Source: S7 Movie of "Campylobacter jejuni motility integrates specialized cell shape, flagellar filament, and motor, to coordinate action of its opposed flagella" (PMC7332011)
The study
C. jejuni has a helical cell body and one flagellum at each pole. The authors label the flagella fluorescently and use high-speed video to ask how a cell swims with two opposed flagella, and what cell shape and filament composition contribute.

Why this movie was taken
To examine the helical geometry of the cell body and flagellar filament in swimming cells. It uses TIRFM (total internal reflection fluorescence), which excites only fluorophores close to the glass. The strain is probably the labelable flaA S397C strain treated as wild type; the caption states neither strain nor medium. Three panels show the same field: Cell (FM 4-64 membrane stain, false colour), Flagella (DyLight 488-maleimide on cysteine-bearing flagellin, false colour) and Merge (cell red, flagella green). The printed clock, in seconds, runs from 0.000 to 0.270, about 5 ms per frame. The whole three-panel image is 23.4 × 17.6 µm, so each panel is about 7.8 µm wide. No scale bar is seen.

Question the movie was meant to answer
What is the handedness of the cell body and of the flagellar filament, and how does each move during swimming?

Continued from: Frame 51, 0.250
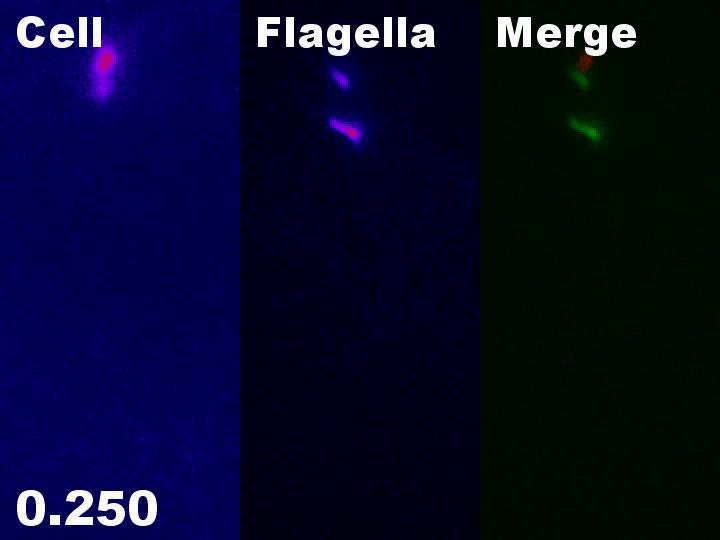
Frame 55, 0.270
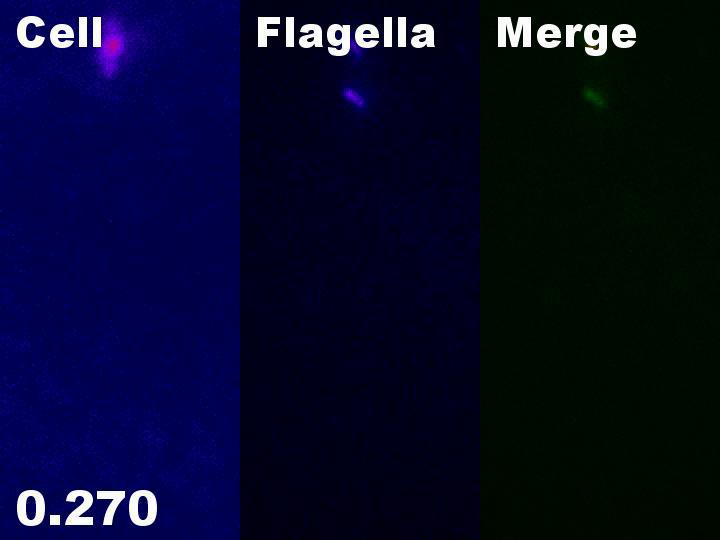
The remaining cell keeps pushing itself forward as it leaves the field, its free filament still turning near 40 Hz. That filament hands over at 0.265, its old turn leaving on one side toward the rear as the next enters opposite, about 1 µm nearer the front, 25 ms after its last handover (unless aliased). The body's visible rear edge gains 0.7–0.8 µm (35–40 µm/s), with some uncertainty as the signal dims. The body-crossing turn fades by 0.260, but the label hides most of its successor, so the half-cycle lag cannot be checked.

The former front FM 4-64 contact slips back about 0.2 µm and another brightens 0.8 µm ahead. The label also covers the front of the body, so its rate can no longer be timed well.

Overall, the movie supports left-handed filaments, one probably wrapped and one trailing, sending waves rearward together. A right-handed, counter-rotating body that adds thrust is likely: its contacts repeatedly lean opposite to the filament stripes, and its wave also travels rearward. The lean is small, and counter-rotation itself is inferred from torque balance.

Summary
*C. jejuni* swims by spinning a helical flagellin filament at each pole while its body counter-rotates to balance torque. The cell tracked throughout (the lower one) apparently wraps its leading filament around the body and trails the other, so both send waves rearward and push together. From 0.020 to 0.040, two filament stripes recur: one crosses the FM 4-64-stained body and one lies behind it. Both repeatedly hand over to a turn 0.8–1.1 µm nearer the front. Filament turnover slows steadily, from about 65 Hz before 0.060 to 50 Hz around 0.120–0.150 and just over 40 Hz after 0.200, unless aliased. Body contacts with the glass also slip slightly rearward while new ones appear ahead every 12–16 ms, suggesting a rearward body wave. The cell covers about 13 µm at a mean near 48 µm/s: it speeds up to about 54 µm/s around 0.080–0.125, then slows to about 42 µm/s. The upper cell dims from 0.050 and leaves only filament traces by 0.095, probably by lifting off the glass. No wrapping, unwrapping or reversal is seen.

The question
Largely answered for the filament, more provisionally for the body. The filament is left-handed if the view is from the glass side and unmirrored: elongated stripes keep one tilt in both cells (0.000, 0.040, 0.095, 0.160, 0.270). Wrapped and trailing filaments turn in the same sense, probably counter-clockwise seen from behind, and send waves rearward (handovers at 0.035–0.040, 0.085–0.090, 0.140–0.160). The body is probably right-handed: its bright lobes lean typically about 15° opposite to the filament stripes through most of the movie (0.045–0.050, 0.095, 0.135, 0.200–0.205, 0.225), and almost never with them. Its contacts suggest corkscrew-like rotation with a rearward wave (0.105–0.120, 0.165–0.210). Opposite handedness also follows if torque balance makes it counter-rotate, but that is inference. Sampling at 5 ms leaves rotation sense and rates provisional.

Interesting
1. *Very low slip that falls further.* Advance per filament turn rises from about 0.7 µm early to about one pitch (1.0 µm) later, with stripes almost fixed to the glass. A viscous medium, the nearby surface or body thrust could explain this. I am moderately sure of the distance, less of the rate. Test: film above 1 kHz at several viscosities and heights above the glass, comparing helical with straight-bodied mutants.

2. *Near-constant lag.* The free filament trails the body-crossing one by about a third of a cycle until 0.095, then by just under half from 0.110 to 0.240, even as both slow. This could reflect coupling through fluid or body, similar motor speeds, or one long wrapped filament reaching past the rear pole, which the movie does not exclude. Low confidence: one cell and few cycles. Test: label the two filaments separately and measure phase over many cells at faster sampling.

3. *Body rhythm follows speed.* Body contacts cycle near 63 Hz at first, about 80 Hz at 0.050–0.100, then about 66 Hz by the end, rising and falling with swimming speed, whereas filament turnover only falls. The cell gains roughly 0.65–0.7 µm per body turn, as a corkscrewing body might, though changing motor torque could drive both. Summed rates imply motors at roughly 105–140 Hz relative to the body, comparable with the ~100 Hz stated for the study's S1 movie. Moderate confidence that the rhythms differ, low for the values. Test: track a body-fixed marker and both filaments simultaneously, varying load.

